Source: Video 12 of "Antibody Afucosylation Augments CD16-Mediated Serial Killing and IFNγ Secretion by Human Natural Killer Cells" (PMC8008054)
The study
The authors mix primary human NK cells with CD20-expressing B-cell lines coated (opsonised) with an anti-CD20 IgG1 antibody or its afucosylated version (anti-CD20-AF), and follow individual cell contacts by live confocal imaging. NK cells bind the antibody through the receptor CD16.

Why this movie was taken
It belongs to the experiments with TAPI-0 (5 µM), an inhibitor used to block CD16 shedding. In these, 721.221 target cells coated with anti-CD20-AF were imaged with NK cells in fibronectin-coated microwells, one NK cell to three targets. Whether TAPI-0 is present in this clip is not clear. By the paper's colour scheme, NK cells are blue (Calcein Red-Orange), target cells green (Calcein Green) and dead cells red (To-Pro-3), over brightfield. Single cropped view. The paper states one image every 3 min for up to 8 h; the printed clock runs 00:00 to 01:29 over 90 frames, one unit per frame, so its units are uncertain. No scale bar is visible in the frames seen.

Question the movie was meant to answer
How do NK cells and opsonised target cells interact over time, and what happens to each cell?

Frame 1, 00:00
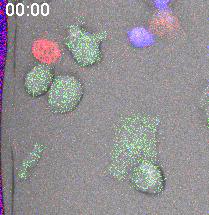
Human NK cells share a fibronectin-coated well with 721.221 B cells whose CD20 carries an afucosylated IgG1. From other work, CD16 grips such an Fc more tightly than the fucosylated form. CD16 then signals through ITAM-bearing adaptors, and the NK cell polarises its lytic granules and releases perforin and granzymes into the synapse. 721.221 cells also lack most classical HLA class I, so inhibition is weak and some killing may not need antibody. Activated NK cells shed CD16 through the metalloprotease ADAM17, which TAPI-0 inhibits; the experiment asks how this affects attachment, detachment and moving on to further targets.

Contact and death are already present as the clip begins. Two NK cells, rich in Calcein Red-Orange, touch or nearly touch a cell that is faintly To-Pro-3 positive, so its membrane is probably leaking; whether they killed it cannot be known from one frame. A strongly To-Pro-3-positive corpse, of unknown origin, lies against a pair of round targets. Those targets and several others retain Calcein Green, so their membranes are intact. Some are rounded, one extends protrusions, and others lie thin and spread, probably adhering to fibronectin. None of these living targets has a clear NK partner yet.

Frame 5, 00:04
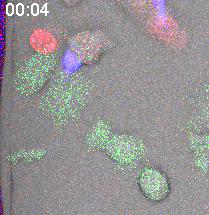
One NK cell leaves the leaking cell and delivers what looks like a fast lytic hit to the next target. It elongates away with a trailing tail at 00:01, and by 00:02 it overlaps the target that was extending protrusions. That target rounds up at 00:03, and at 00:04 it has lost most of its Calcein Green and turned faintly To-Pro-3 positive. Losing calcein while admitting a DNA dye means the membrane has been breached, probably by perforin released at the synapse. Contact to leakage took about two frames, roughly 6 min if frames are 3 min apart. Antibody-CD16 signalling is the likely trigger, though low HLA class I may contribute.

The same NK cell now sits at that victim's edge and touches one of the paired targets, still Calcein Green positive, so this may begin another engagement. The second NK cell instead stays attached by a narrow neck to the first leaking cell, whose To-Pro-3 signal strengthens. Detachment therefore differs between these two cells, and the cause is not visible.

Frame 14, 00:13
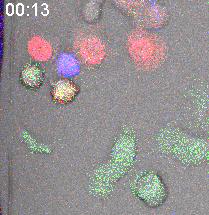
The same NK cell is now killing serially while still holding its last victim. From 00:05 it bridges the leaking cell and the nearer paired target, which contracts into a dense ball by 00:07 and takes up To-Pro-3 between 00:07 and 00:09, about four frames after first touch. The ball keeps much of its Calcein Green while dye enters, unlike the previous victim's rapid calcein loss. That suggests an apoptosis-like contraction, probably granzyme-driven, together with limited perforin damage. In other work NK killing through Fas is slow and granule killing rapid (PMC5216932), so the pace favours granules, though death-receptor signalling is not excluded.

From 00:08 the NK cell also sends a fine side process toward the other paired cell, and by 00:10 it grips three targets at once. That cell was already contracting before the process was visible, so what started its rounding is uncertain. By 00:13 it is compact and still mostly calcein-positive, with To-Pro-3 just beginning to rise, so it may be starting to leak.

By 00:13 the NK cell has let go of the older victim and rounded up, still touching the nearer target. The second NK cell's leaking partner is now strongly To-Pro-3 positive and appears free of its neck. Distant targets without NK contact keep crawling with calcein intact, arguing against general toxicity.

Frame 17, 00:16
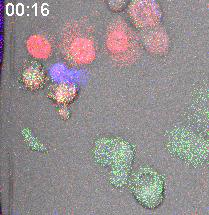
The nearer paired target is now breaking up under continued NK contact. A protrusion at 00:15 becomes a rounded bleb, still joined or touching, at 00:16, while more To-Pro-3 enters and some Calcein Green remains. This strengthens the apoptosis-like reading: granzyme-activated caspases probably let actomyosin squeeze the weakened cortex outward. Its partner, left undecided earlier, also becomes clearly To-Pro-3 positive by 00:15–00:16 while staying compact, so it is probably dying too. This follows the NK cell's contact with it at about 00:09–00:11 by some six frames, which makes this NK cell the likely killer, although the partner had begun to contract before that touch was visible.

The two older victims differ: each holds a dense To-Pro-3-positive core, probably the nucleus, within a dim halo of permeable cytoplasm, which suggests a more lytic death.

The NK cell stays round and attached through 00:15, then at 00:16 stretches along the blebbing target and extends a thin edge into open space. It is probably repolarising its actin to move, but has not detached. Targets without NK partners keep crawling with calcein intact.

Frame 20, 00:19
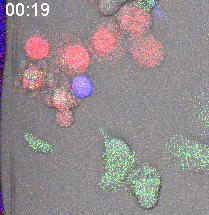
The NK cell stays at the kill site instead of leaving. It withdraws the thin edge it had extended at 00:16, slides along the blebbing target's flank by 00:18, and is round again by 00:19, close against both that target and an older victim. The stretch was therefore a shift around its prey, not the start of departure. Residual CD16-antibody or integrin bonds may hold it, but TAPI-0 cannot be credited from this clip.

The blebbing target loses calcein as its bleb enlarges and takes up To-Pro-3. Its partner is now clearly dying: between 00:18 and 00:19 its compact body gives way to a dye-positive remnant in a diffuse halo, probably secondary necrosis after an apoptosis-like start.

Near the upper victims, one leaking body swells and brightens by 00:19, probably as water enters through its failing membrane. Another NK cell borders its neighbour, beside a newly visible calcein-positive target. The uncontacted crawling target retracts a lobe to a thin tail, still intact.

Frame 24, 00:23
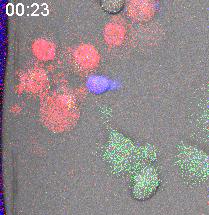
The nearer paired target passes from blebbing to full membrane failure: its bleb expands from 00:20, and by 00:22 it is a large To-Pro-3-filled balloon with only a scrap of calcein left. Water is probably entering faster than the failing cortex can resist, so this looks like secondary necrosis. Its partner also loses its remaining calcein and becomes diffuse. The swollen upper victim fades to a ghost at 00:23, probably by rupture, though a focus change is possible.

The NK cell reaches toward the living target's thin process at 00:21, perhaps brushing it, but rounds up at 00:22. By 00:23 it has moved clear of the balloon and extends a protrusion into open space. That target keeps its calcein and broadens its process, so no lethal hit is evident.

One earlier argument needs softening: a small, thin calcein-positive body with no NK cell nearby abruptly loses calcein at 00:21. With only faint To-Pro-3, it may be an anucleate fragment, but delayed injury or spontaneous death remains possible.

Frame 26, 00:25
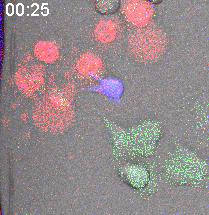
The NK cell is pulling away from its victims but has not fully let go. Between 00:23 and 00:24 its body moves outward, and by 00:25 two thin strands trail behind it: one reaches the nearest older corpse, the other points toward the ballooned target. This corrects my impression that it had moved clear. Actomyosin probably drives the body forward while CD16-antibody or integrin bonds hold patches of membrane, drawing them into tethers. Retained CD16 would fit this, but ordinary retraction fibres would look similar.

A small new protrusion points toward the living target's thin process without visibly touching it. That target shifts its body away as the process narrows, and its calcein is preserved. Its rounded neighbour becomes more compact by 00:25 but remains calcein-positive, with no NK contact and no clear To-Pro-3, so this need not be injury.

The upper ghost returns as a large, round To-Pro-3-positive body, so it had probably changed focus rather than ruptured; further swelling is possible.

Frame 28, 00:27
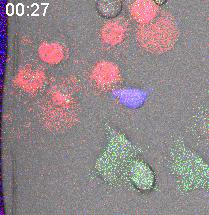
The NK cell now breaks one of its two attachments but stays linked to, or pressed against, the nearest older corpse. The strand that pointed toward the ballooned target is gone by 00:26, while the other shortens to a small patch at the corpse's edge. By 00:27 the NK cell is elongated, its rear still beside the corpse and a thin protrusion at the opposite end, as expected of a migrating lymphocyte. The corpse shifts the same way, further than the neighbouring dead cells, so the NK cell is probably towing it. That would mean the remaining bond is stronger than the corpse's hold on the fibronectin. CD16-antibody or integrin bonds could carry this load, though passive drift cannot be excluded.

The living target's process tip looks separate at 00:26, but a faint process is visible again at 00:27, so severing is not established. Its body shifts away beside its compact neighbour. Both keep calcein without clear NK contact, so no new attack is evident.

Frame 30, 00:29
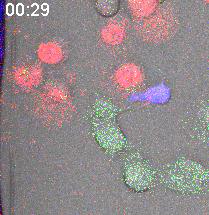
The NK cell keeps migrating with its old victim in tow, and the case for a real bond is now stronger. The corpse follows it in both steps over a similar distance, while the other dead cells nearby hardly move, so drift is unlikely. By 00:29 the NK cell's rear has drawn out into a thick tail beneath the corpse, with faintly dye-positive material between them. This tail is probably a uropod, where rear actomyosin contracts against bonds that have not released. Whether CD16-antibody or integrins carry the load remains open.

The crawling target is also closing the gap. It pushes a broad lobe toward the NK cell at 00:28, and by 00:29 its body has followed, leaving its neighbour except perhaps for a thin link. A fine process now runs from the lobe to, or just below, the NK cell's tail, so contact is possible. It keeps its calcein without clear To-Pro-3, so no lethal hit is evident. Its former neighbour spreads toward another living target, showing that its earlier compaction was not lethal.

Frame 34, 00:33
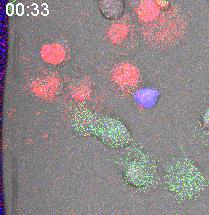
The NK cell stops migrating and settles back against its old victim, so the attachment that towed the corpse still holds. Its tail disappears at 00:30 as it extends along the corpse's flank, reappears at 00:31, then shortens until the cell is compact by 00:33. Actomyosin probably keeps shifting its front and rear around an unreleased CD16-antibody or integrin bond; the corpse makes no further outward progress.

The crawling target escapes that encounter. Its fine process is gone at 00:30, its body contracts away by 00:31, and it then sends a broad lobe toward the once-paired victims. It keeps its calcein, so any brief NK contact has not visibly breached it.

At 00:33 that lobe reaches the ballooned victim, whose broad To-Pro-3-positive halo disappears from its former place. Both paired remnants shift toward the living cell while the nearby older corpse stays put. The crawler may be pulling connected debris as the fragile balloon collapses, though rupture alone could have displaced them. To-Pro-3 along its lobe is probably debris overlap, not death.

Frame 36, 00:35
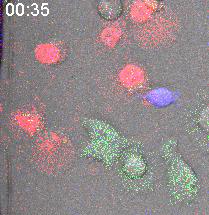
The NK cell resumes migrating and tows its old victim again. It stays compact at 00:34, then by 00:35 is elongated, with fine processes at both ends. The corpse follows it while the other corpses shift slightly the opposite way along with the well wall, so field drift cannot explain the towing. A To-Pro-3-positive scrap travels with the NK cell's rear and is probably victim debris held by the unreleased bond; CD16-antibody or integrins remain candidates.

The balloon had not collapsed, as I suggested at 00:33: its halo is visible again at 00:34. The paired remnants are displaced together in one abrupt step, still apparently linked, and move further by 00:35. The crawler may have dislodged them, but it has separated by then, so its pull cannot explain the later movement; fluid flow is possible.

The crawler spreads a two-lobed edge and overlaps its neighbour, with calcein retained and no clear To-Pro-3, supporting debris overlap earlier. The farther living target extends a narrow-necked protrusion without touching the NK cell.

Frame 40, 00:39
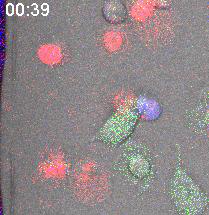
The crawling target now brings itself to the NK cell, starting what is probably a new killing engagement. It leaves its neighbour, contracts by 00:37, then sends a lobe toward the NK cell's attached rear at 00:38. Up to then the NK cell has remained beside the corpse, reshaping its front without making progress. By 00:39 it is rounder, with a broad cap pressed against the lobe, as expected if it is repolarising from migration to a synapse. Antibody-CD16 binding could drive this, but signalling is not visible. The target becomes compact yet keeps its calcein, so lethal attack is not established.

Between 00:38 and 00:39 the towed corpse loses its dense To-Pro-3 core. A dim, speckled patch lies nearer the contact, overlapping the target's tip, so dye there need not mean leakage. Pulling by the two cells probably displaced or broke the corpse, though it may have left focus.

The paired remnants jump again at 00:36, then largely stay put; adhesion or flow could explain this.

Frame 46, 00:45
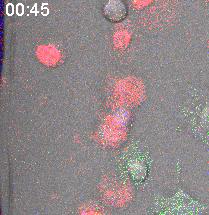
The NK cell completes another kill while still holding its old victim, so its killing capacity is not yet exhausted. The target that touched it at 00:38 rounds up by 00:40 and loses much of its calcein; To-Pro-3 appears at 00:41 and builds until the cell is strongly positive by 00:45. This order resembles the fast lytic hit at 00:04: perforin pores probably release free calcein at once, while To-Pro-3 brightens gradually as it enters and binds nucleic acid. CD16 is a likely trigger, but low HLA class I may contribute.

The old corpse reappears at 00:40 as a round but smaller and dimmer body, with a faint dye-positive fragment between it and the fresh victim by 00:41. A lobe beside the NK cell swells from 00:43 into a large balloon by 00:45, so the corpse was damaged but not dispersed at 00:39, and water is probably entering what remains. The NK cell, wedged between both victims, looks smaller and dimmer. Overlap or defocus could explain this, as could dye loss; its own death is not evident.

The neighbouring target retains calcein although the paired remnants drift past it, so contact with dead cells alone has not killed it.

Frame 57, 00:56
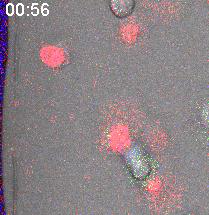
The NK cell is alive, settling the doubt at 00:45, and is probably engaging its next target. It stays largely overlapped by its newest victim through 00:50, emerges on that corpse's flank by 00:52, and is round beside the neighbouring living target at 00:54. By 00:56 it has elongated over that target while its rear still touches the newest victim, so it again seeks fresh prey before releasing the last. Antibody-CD16 binding could support a new synapse. The target had pulled into a smooth ball by 00:54, but it also compacted at 00:49 and re-spread at 00:50. With calcein retained and no clear To-Pro-3 inside, a lethal hit is not established.

The newest victim condenses into a compact, bright To-Pro-3-positive body. The old towed corpse instead dims to a diffuse ghost, probably as its contents disperse, though defocus is possible. The NK cell no longer visibly holds it, so that long attachment has probably ended. Dye-positive remnants move erratically around the living target, which suggests flow or tugging on loose debris.

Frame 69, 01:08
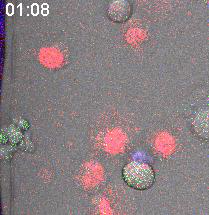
The NK cell keeps hold of its latest target and has probably already breached it. At 00:58 it overlaps the rounded, calcein-rich target. At 00:59 the target's outline turns knobbly, and from 01:00 To-Pro-3 appears across it beside the remaining calcein, about four frames after engagement. Contraction with early, partial dye entry resembles the nearer paired target at 00:07–00:10, so limited perforin damage with granzyme-driven contraction is probable. The dye then changes little. The target becomes angular at 01:06 and a smooth sphere by 01:08, probably as water enters, but its membrane has not failed completely.

From 01:00 the NK cell sits at the target's flank, spreads sideways at 01:02, and by 01:08 forms a small, lobed cap, apart from its newest victim. Its Calcein Red-Orange brightens again at 01:05, so its earlier dimming was at least partly overlap or defocus. Its calcein-positive area is nevertheless less than half of that during migration, so it may be shrinking.

The compact To-Pro-3-positive body near the NK cell cannot be assumed to be the old towed corpse: from 00:52 to 00:55 it was visible separately from that corpse's ghost. It may be another dead cell or a shed core. The paired remnants appear to pass beneath the target to its other side; loose tethering or flow could carry them.

From 01:05 a calcein-positive, lobed body lies at the well wall without visible NK contact; it may be blebbing or a cell cluster.

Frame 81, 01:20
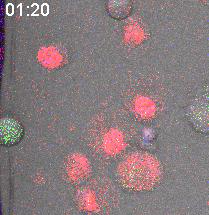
The NK cell completes another kill, at least the fourth visible one, as the leak that began around 01:00 ends in full membrane failure. The target is drawn out toward the NK cap at 01:10, becomes angular by 01:12 and bulges at 01:14. Between 01:16 and 01:20 it swells, loses most of its calcein and fills diffusely with To-Pro-3, as water and dye enter. Ballooning comes about 20 frames after engagement, but first leakage took only about four. The nearer paired target also leaked after about four frames and ballooned at 16 to 18, so this death follows a similar two-stage course and does not by itself show that the NK cell's granules or CD16 signalling are exhausted.

The NK cell narrows its contact and parts from the target by about 01:14, before the main dye influx but some 14 frames after the first leakage, so the attachment again outlasted the initial breach. By 01:20 it is separate and small. It has been irregular and lobed since about 01:05, and its calcein-positive area is now roughly a quarter of that during migration. Dye loss or defocus could contribute, but shrinkage and blebbing of a failing cell are possible; its death is not established.

The lobed body at the well wall smooths into a calcein-retaining sphere by 01:16, so it was probably one living cell blebbing reversibly.

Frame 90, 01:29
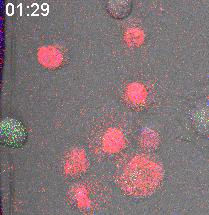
The serial killer now dies itself, which settles the doubt at 01:20. The NK cell is small and still holds some Calcein Red-Orange through 01:23. It rounds up at 01:24 as a diffuse To-Pro-3 signal becomes clear, then swells. Its calcein shrinks to a patch on one side by 01:26 and is only a faint remnant at 01:29, while To-Pro-3 fills the rest. A long shrunken, lobed stage before leakage suggests a programmed death ending in membrane failure, though slow lytic damage is possible.

Activation-induced death after repeated CD16 signalling is a plausible cause. In other work, TAPI-0 reduced NK detachment from rituximab-coated targets and raised NK death after contact from 23% to 38%, mostly in cells that failed to detach (PMC6122987). One cell cannot show whether blocked shedding contributed here. Self-inflicted granule damage or phototoxicity is also possible; no attacking NK cell is visible.

Its separation from the last victim, complete by 01:20, may therefore reflect a failing cell losing its grip. That victim stays swollen and permeable, while the target at the well wall, without visible NK contact, retains calcein.

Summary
NK cells recognise antibody-coated B cells through CD16 and, in other work, kill them by releasing perforin and granzymes into the contact. Here one NK cell does most of the visible killing. It left an already leaking cell and breached its next target by 00:04, with calcein loss and To-Pro-3 entry. It then bridged to a pair of targets: the nearer contracted and began to leak at 00:07–00:09, blebbed at 00:16 and ballooned by 00:22, while its partner, touched at about 00:09–00:11, leaked from about 00:13–00:15 and broke down around 00:19. From 00:25 the NK cell migrated with an old corpse attached. A crawling target reached it at 00:38 and was strongly To-Pro-3 positive by 00:45. A last target, engaged around 00:56, leaked partly from 01:00 and ballooned at 01:16–01:20. The NK cell was shrunken and lobed from about 01:05, took up To-Pro-3 clearly from 01:24 and had almost no calcein at 01:29. That makes four well-supported kills and one probable (the partner, which was already contracting when first visibly touched), before its own death.

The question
The movie answers this partly. It clearly shows what happens to each partner: one NK cell contacts target after target, often before releasing the last victim; contacted targets lose membrane integrity (00:02–00:04, 00:05–00:22, 00:38–00:45, 00:56–01:20); and the NK cell finally becomes permeable (01:24–01:29). At least one target without visible NK contact still holds calcein at the end. The clip does not show why. Its legend says the serial killing was boosted by TAPI-0, so the drug was presumably present, but the frames carry no label, CD16 signal or matched control, and one cell cannot show a boost. In earlier work with another antibody and target, TAPI-0 left lysis unchanged, reduced detachment and raised NK death (PMC6122987); long attachment and death here are compatible with that, not proof of it. Antibody dependence is also untested, since these targets have little HLA class I. Real durations are uncertain: the clock advances one unit per frame here but three in two of the paper's other clips.

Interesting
1. The NK cell tows a corpse (00:26–00:35), so a bond outlasts the kill and bears load. I am fairly sure of the towing, but not of the molecule. In the paper's clip without TAPI-0 (Video 11) an NK cell also stays joined to its dead target, partly by a narrow neck, before leaving, so a tether alone does not reveal blocked shedding. Shedding-resistant CD16, integrin blockade and labelled CD16 at the tail would test this.

2. Deaths differ in form more than in speed of first leakage. Every target killed after a visible contact first admits dye within about two to six frames, including the last. Two lose calcein at once, as expected of strong perforin damage; the paired targets and the last contract and keep calcein while leaking slightly, and the nearer paired target and the last balloon some 16 to 24 frames after contact. This could mean different perforin doses, membrane repair or granzyme-driven apoptosis followed by secondary necrosis. The movie gives no clear sign that killing slows with each target. Granzyme and caspase-8 reporters in targets, with a degranulation marker, would separate these.

3. The crawling target approaches its killer, possibly touching it at 00:29 unharmed before dying after 00:38. Brief contact may be insufficient, or the approach may be chance. My confidence is low. Tracking many targets, with synapse and calcium imaging, would test both.

